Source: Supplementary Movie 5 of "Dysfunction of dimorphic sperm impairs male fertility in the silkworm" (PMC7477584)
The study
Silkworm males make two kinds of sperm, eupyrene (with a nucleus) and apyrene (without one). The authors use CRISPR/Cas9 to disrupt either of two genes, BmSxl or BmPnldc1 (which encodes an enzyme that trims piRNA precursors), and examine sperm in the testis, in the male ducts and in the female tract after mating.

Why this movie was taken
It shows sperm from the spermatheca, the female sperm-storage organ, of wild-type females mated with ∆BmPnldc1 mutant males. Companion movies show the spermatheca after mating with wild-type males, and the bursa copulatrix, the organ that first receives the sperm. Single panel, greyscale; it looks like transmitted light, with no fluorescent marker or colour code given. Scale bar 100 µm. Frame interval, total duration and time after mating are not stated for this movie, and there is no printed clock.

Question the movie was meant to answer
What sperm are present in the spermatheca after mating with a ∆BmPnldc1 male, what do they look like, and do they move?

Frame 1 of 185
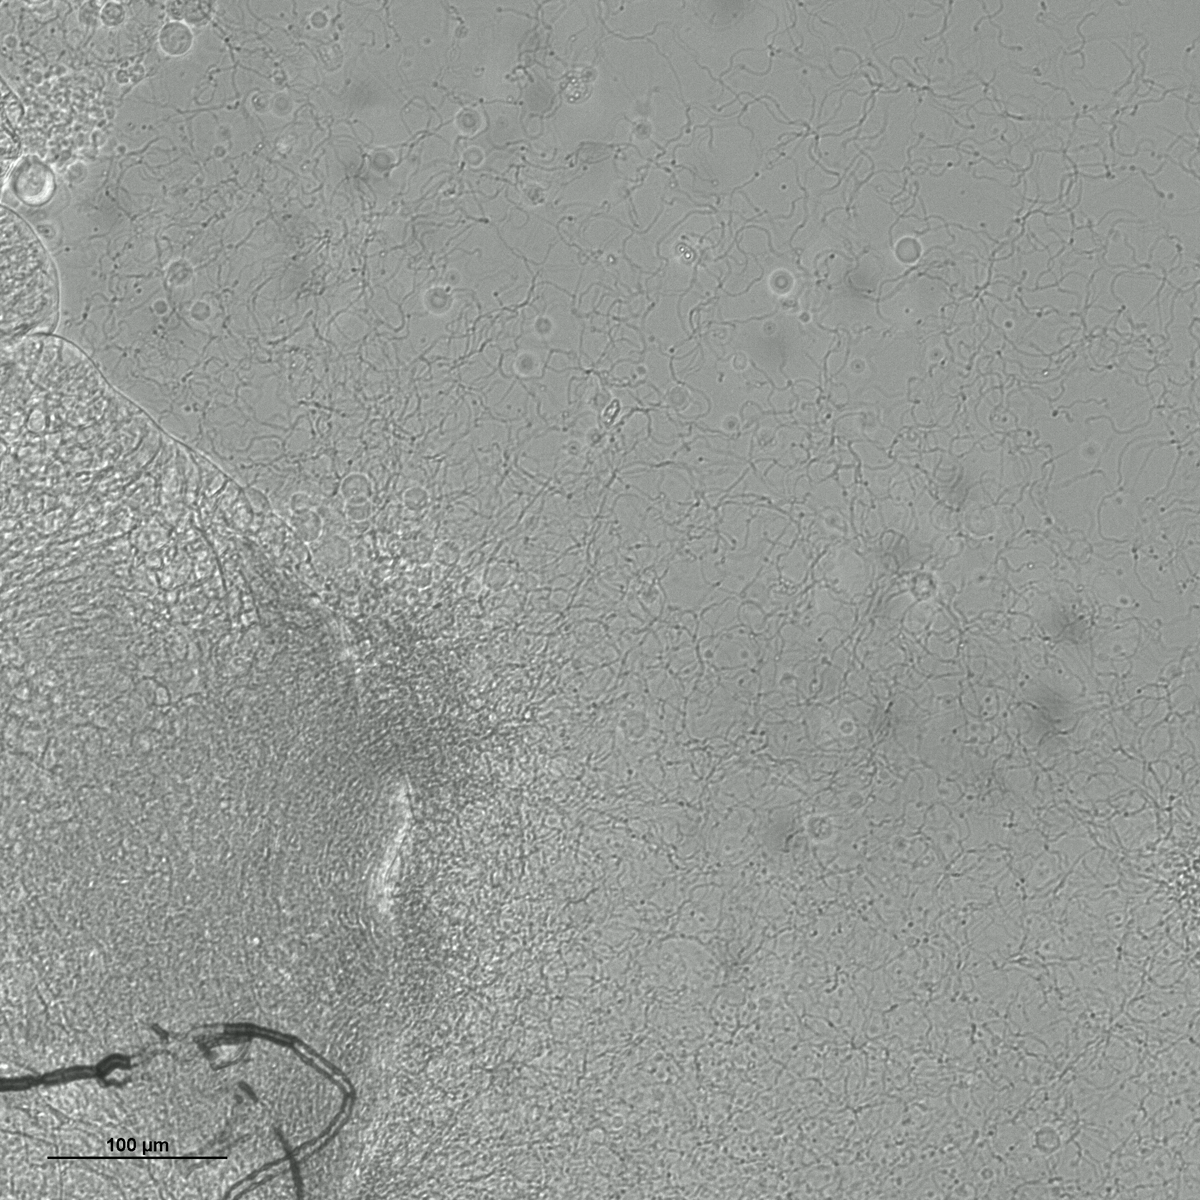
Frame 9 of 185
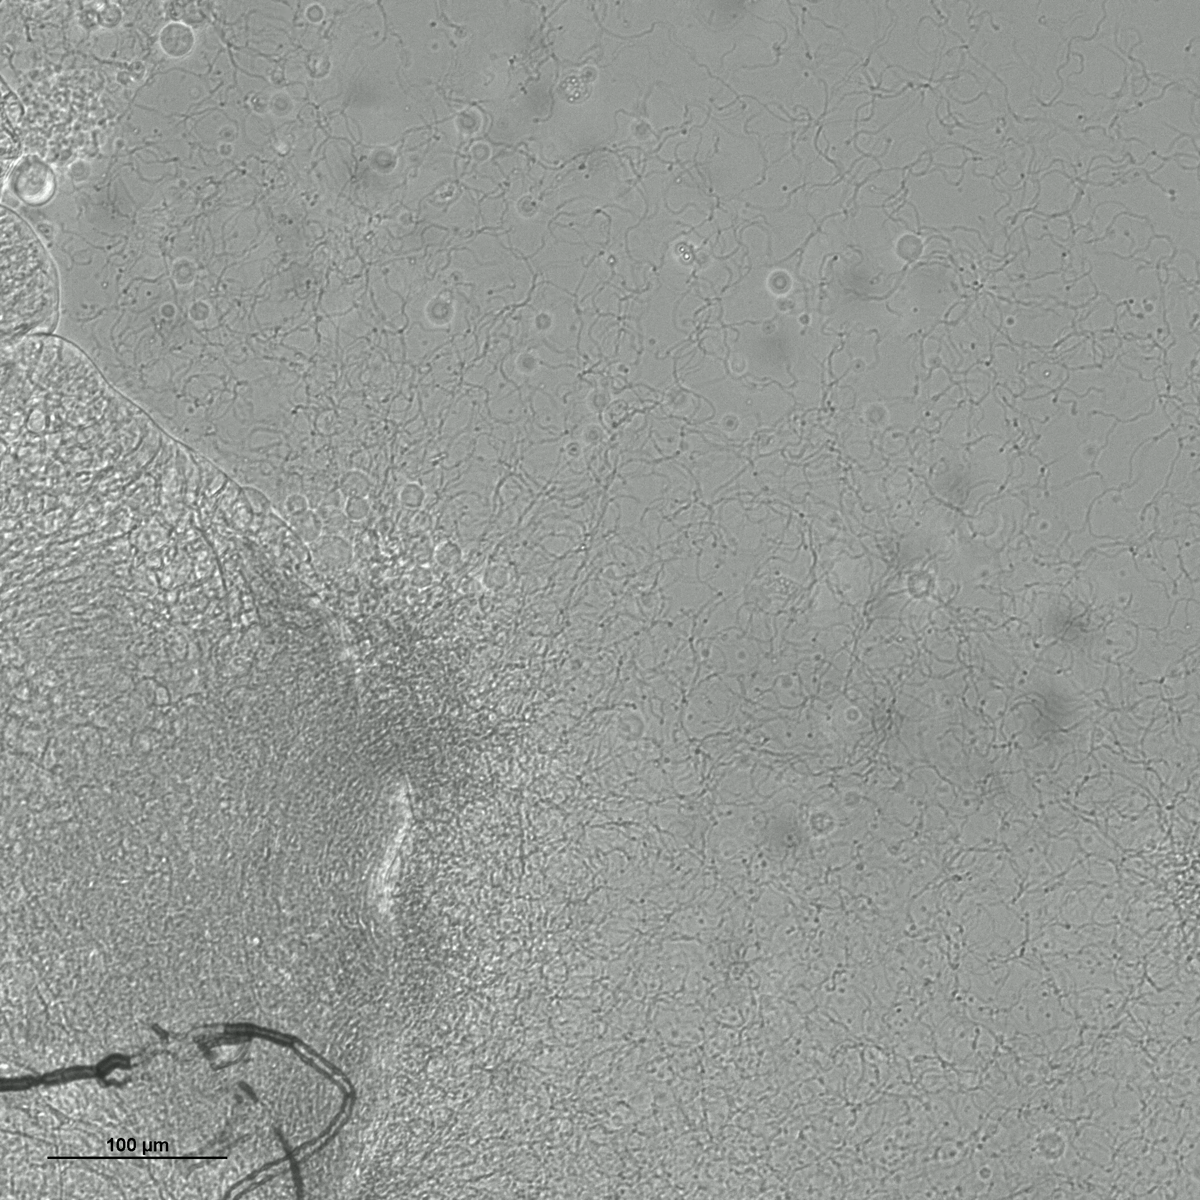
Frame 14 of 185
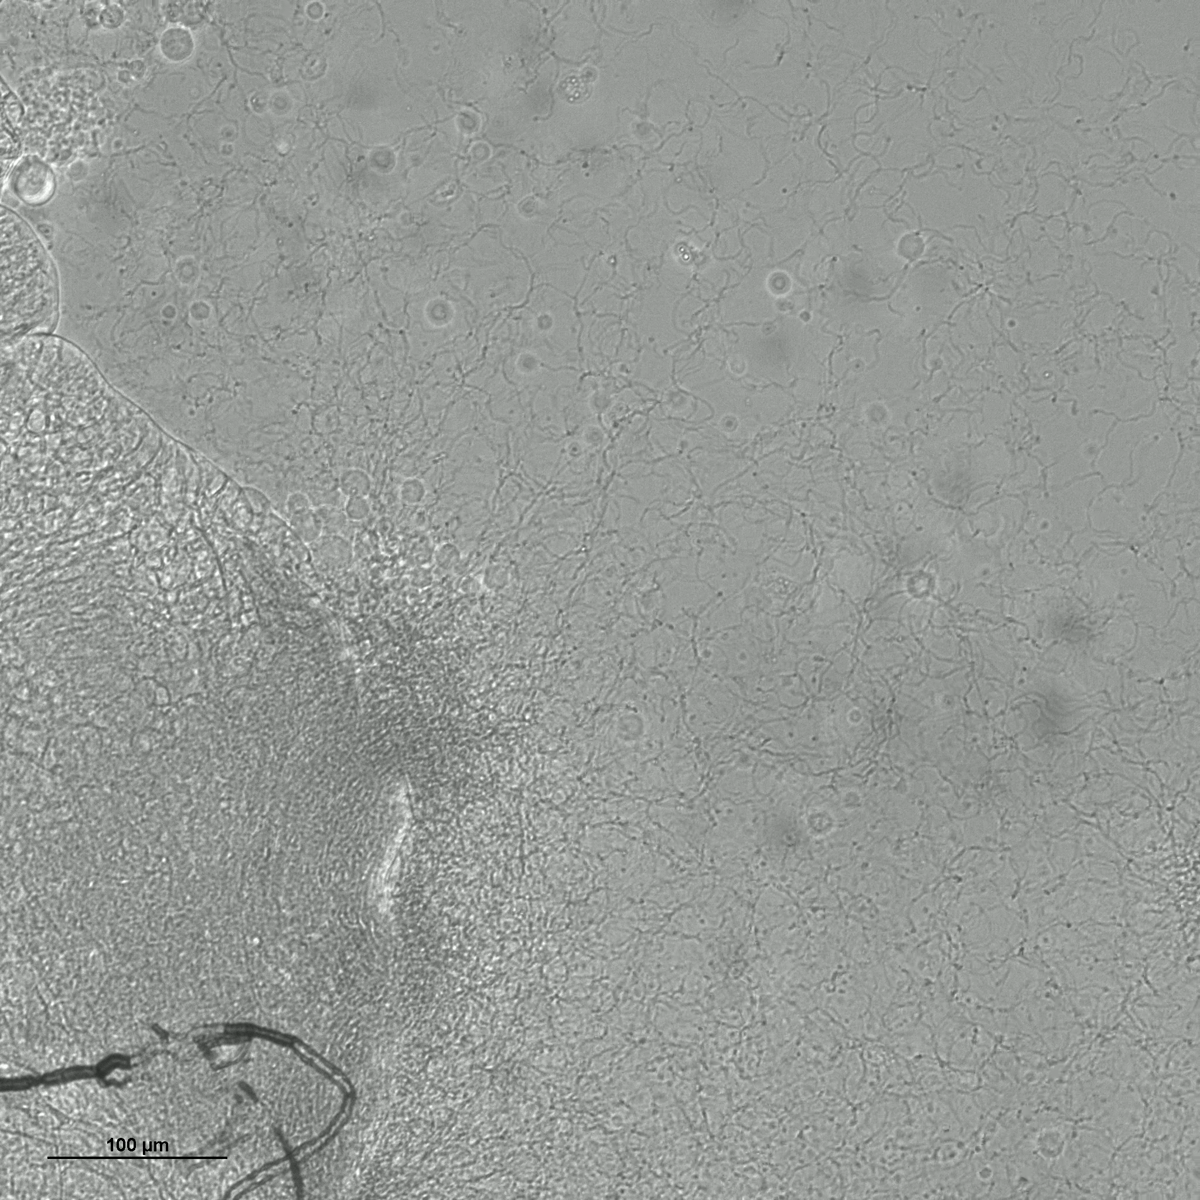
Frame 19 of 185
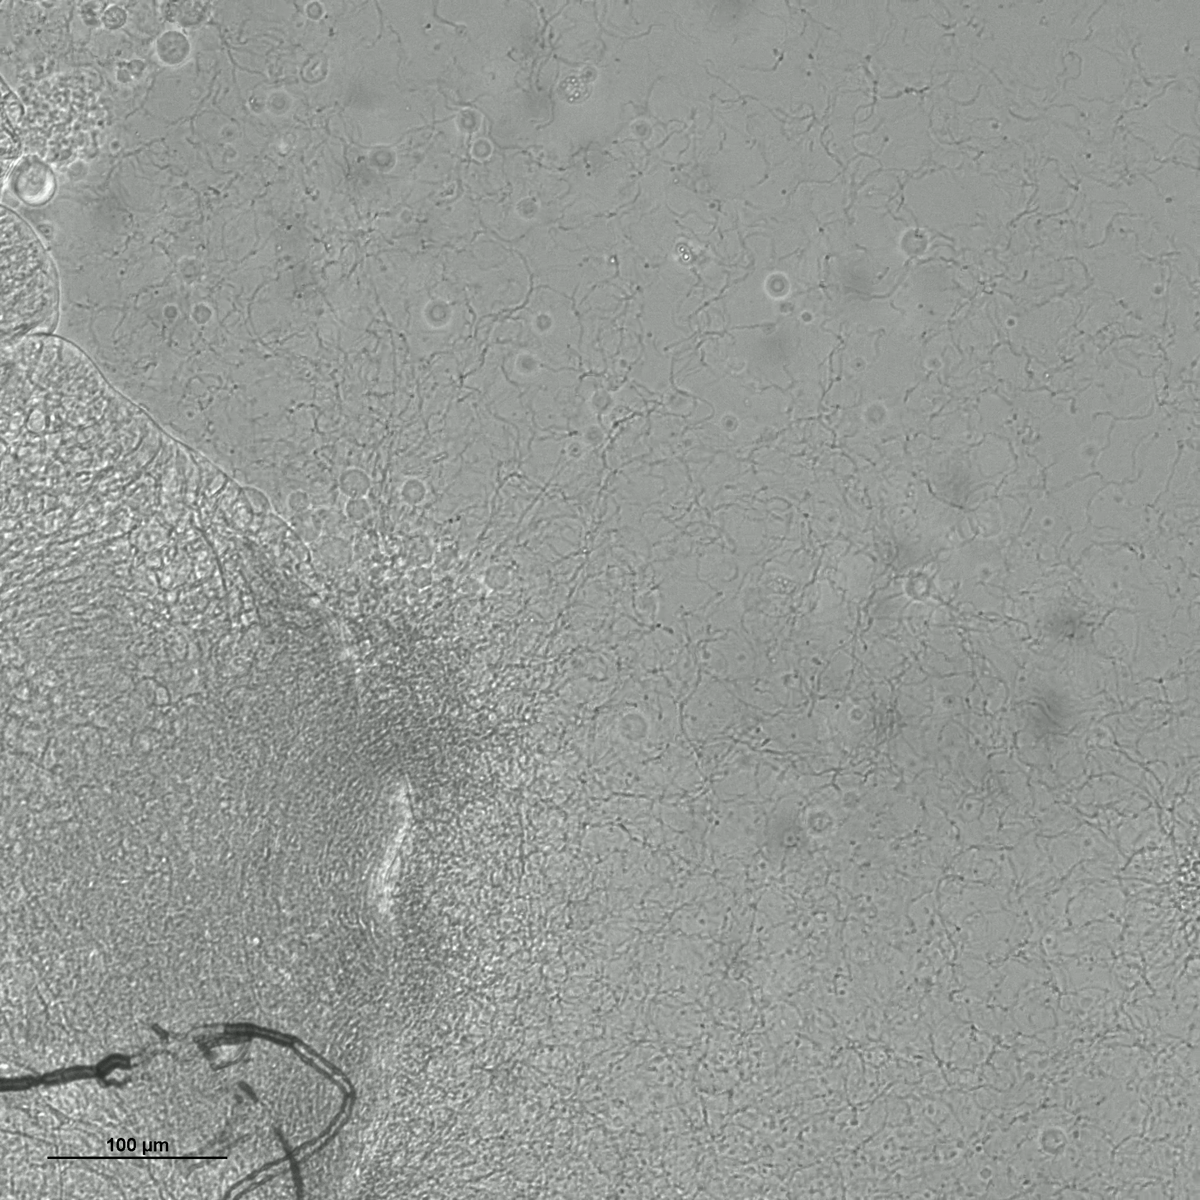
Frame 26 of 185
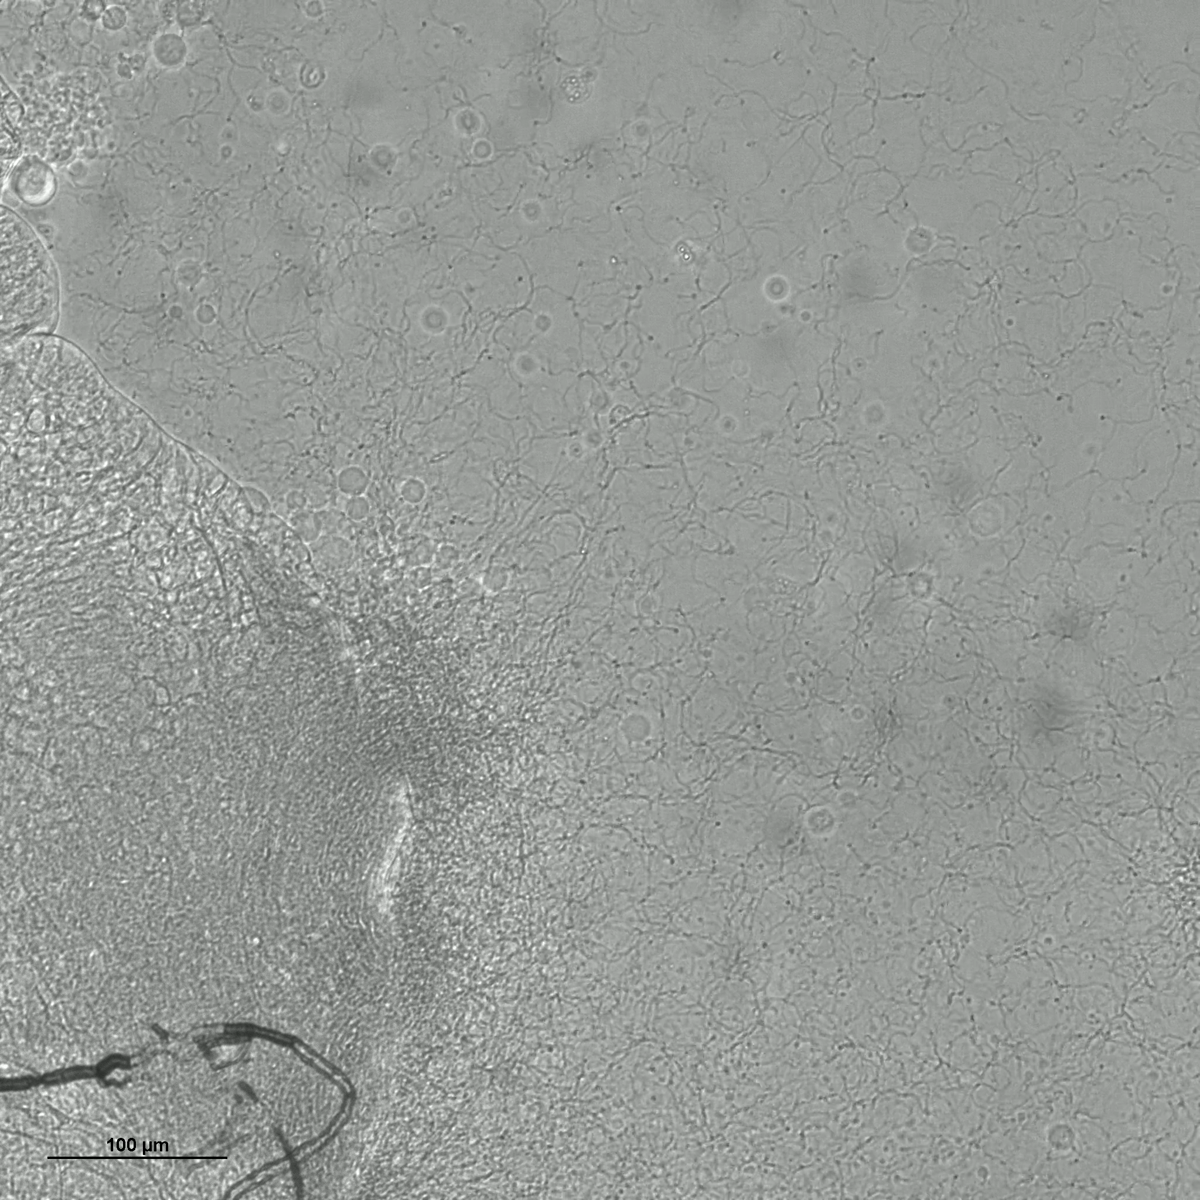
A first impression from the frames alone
A large, motile, loose sperm population fills the storage organ after mating with the mutant male, with no bundles or long smooth threads visible. The frames show many thin, kinked threads that keep taking new curves to the last frame. None forms an ordered bundle or a long, broadly arched, nearly still thread. In other work (PMC8970482), BmPnldc1 loss disrupts eupyrene sperm, so these are probably apyrene. If so, apyrene sperm can leave the bursa, enter storage and keep beating without normal eupyrene partners, so the dependence between the two types would run only one way. The type is inferred, because there is no nuclear marker.

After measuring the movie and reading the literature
Helper sperm reach storage with few fertile partners
In the one movie of the storage organ after mating with a silkworm male whose fertilising sperm are defective, the spilled sperm are mostly thin, kinked and constantly beating, like the nucleus-free helper type, which is what the source paper already says this movie shows.

The result is already in the source paper, and this movie cannot by itself settle sperm type, because it has no DNA label, its dense mass is unresolved, and it is the only spermatheca filmed after this single mating. It also shows sperm outside the organ, not an organ that is full.

Within those limits the observation holds. Thin, kinked threads keep reshaping throughout. With duplicate playback frames removed, image correlation in the fluid falls to about zero while most tissue stays at 0.9-1.0, with no stage shift. Droplets wander, so there is some stirring.

Quiescent eupyrene sperm should survive a temporal-median image and beating apyrene sperm should vanish. This movie keeps 1 long static segment, against 48 and 40 in the two spermathecae that contain eupyrene sperm. The contrast holds at four thresholds. Artificial static arcs added to this movie were readily detected: 30 arcs gave 22-39 segments. The controls also set limits. Faint arcs jittered by 2 px were nearly all missed, so a few eupyrene threads pushed about by their neighbours could escape. In the crowded bursa after the same mating (S4) the arcs were mostly missed, so its zero is not a replicate of absence; S4 repeats only the kinked, motile threads. Static threads in the ∆BmSxl bursa were also undercounted (3 segments), and single-frame counts do not separate the movies.

The best explanation is that most of these are apyrene sperm that migrated and stayed motile. Type is inferred from shape and movement, backed by the paper: mutant males seldom release eupyrene bundles, those found have malformed nuclei, and apyrene sperm look normal (Fig. 6j).

The authors say of this movie 'masses of apyrene spermatozoa but few eupyrene spermatozoa', and their Discussion says eupyrene deficiency did not alter apyrene migration. With the empty spermatheca after ∆BmSxl mating (Fig. 4d′), that is the proposed one-way dependence. A later study of another eupyrene gene, BmPMFBP1, used the DNA stain and found no nuclei and only apyrene sperm. 'Without any eupyrene partners' remains too strong for ∆BmPnldc1: the paper says few, and 15-26% of mutant males kept some fertility. Supplementary Fig. 7 could not be displayed.

A possible extra, faster reshaping here than in the two control spermathecae (0.60 versus 0.85), is not borne out in the bursae (0.78 mutant, 0.75 wild type), so it stays a weak lead.

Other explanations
1. Sizeable numbers of eupyrene sperm are in the dense mass or outside the field (about 15%; compatible with most spilled threads being apyrene). For: interior unresolved, one field, one female. Against: eupyrene threads spill into the fluid in 2 of 2 eupyrene-containing spermathecae (S3, S7); the paper reports rarity in bursa and male duct.
2. Faint eupyrene threads in the fluid are missed because active sperm push them (about 8%). For: jittered faint spike-ins gave 2 segments for 30 arcs. Against: none stood out by eye in the single frames examined.
3. Motile but malformed eupyrene sperm that look apyrene (about 3%). For: no DNA label. Against: eupyrene release is largely blocked (Fig. 6j); eupyrene sperm are quiescent in the control bursa.
4. Passive motion from drift or flow (about 2%). For: droplets wander. Against: fixed tissue, threads change curvature.

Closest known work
PMC7477584 (opened), the source: same movie, same result, same conclusion. Nothing is left as new except a measurement of what the authors state in words.
PMC8970482 (opened): ∆BmPMFBP1 silkworm males, a different eupyrene gene. Plump bursa and spermatheca, no nuclei by DAPI, only apyrene sperm on smears. Same migration without eupyrene sperm, with the nuclear stain this movie lacks. It cites, but did not make, the BmPnldc1 finding.
PMC10926456 (review, passages opened): triploid males transfer apyrene but lack eupyrene sperm and rescue ∆sxl matings; lists pnldc1 as eupyrene-specific.
PMC11106986, PMC7708454, PMC13115824: search results only, not opened.

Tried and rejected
Stage drift (0.0 px in tissue). Playback duplicates: real, removed. Single-frame long-segment density: does not separate movies because crossings break threads. S4 as a measured replicate of absence: withdrawn after spike-in arcs were mostly not recovered there. Faster beating without eupyrene sperm: not supported by the bursae and not separable from sampling. First memory-limited run redone as a check. Supplementary Fig. 7 could not be displayed.

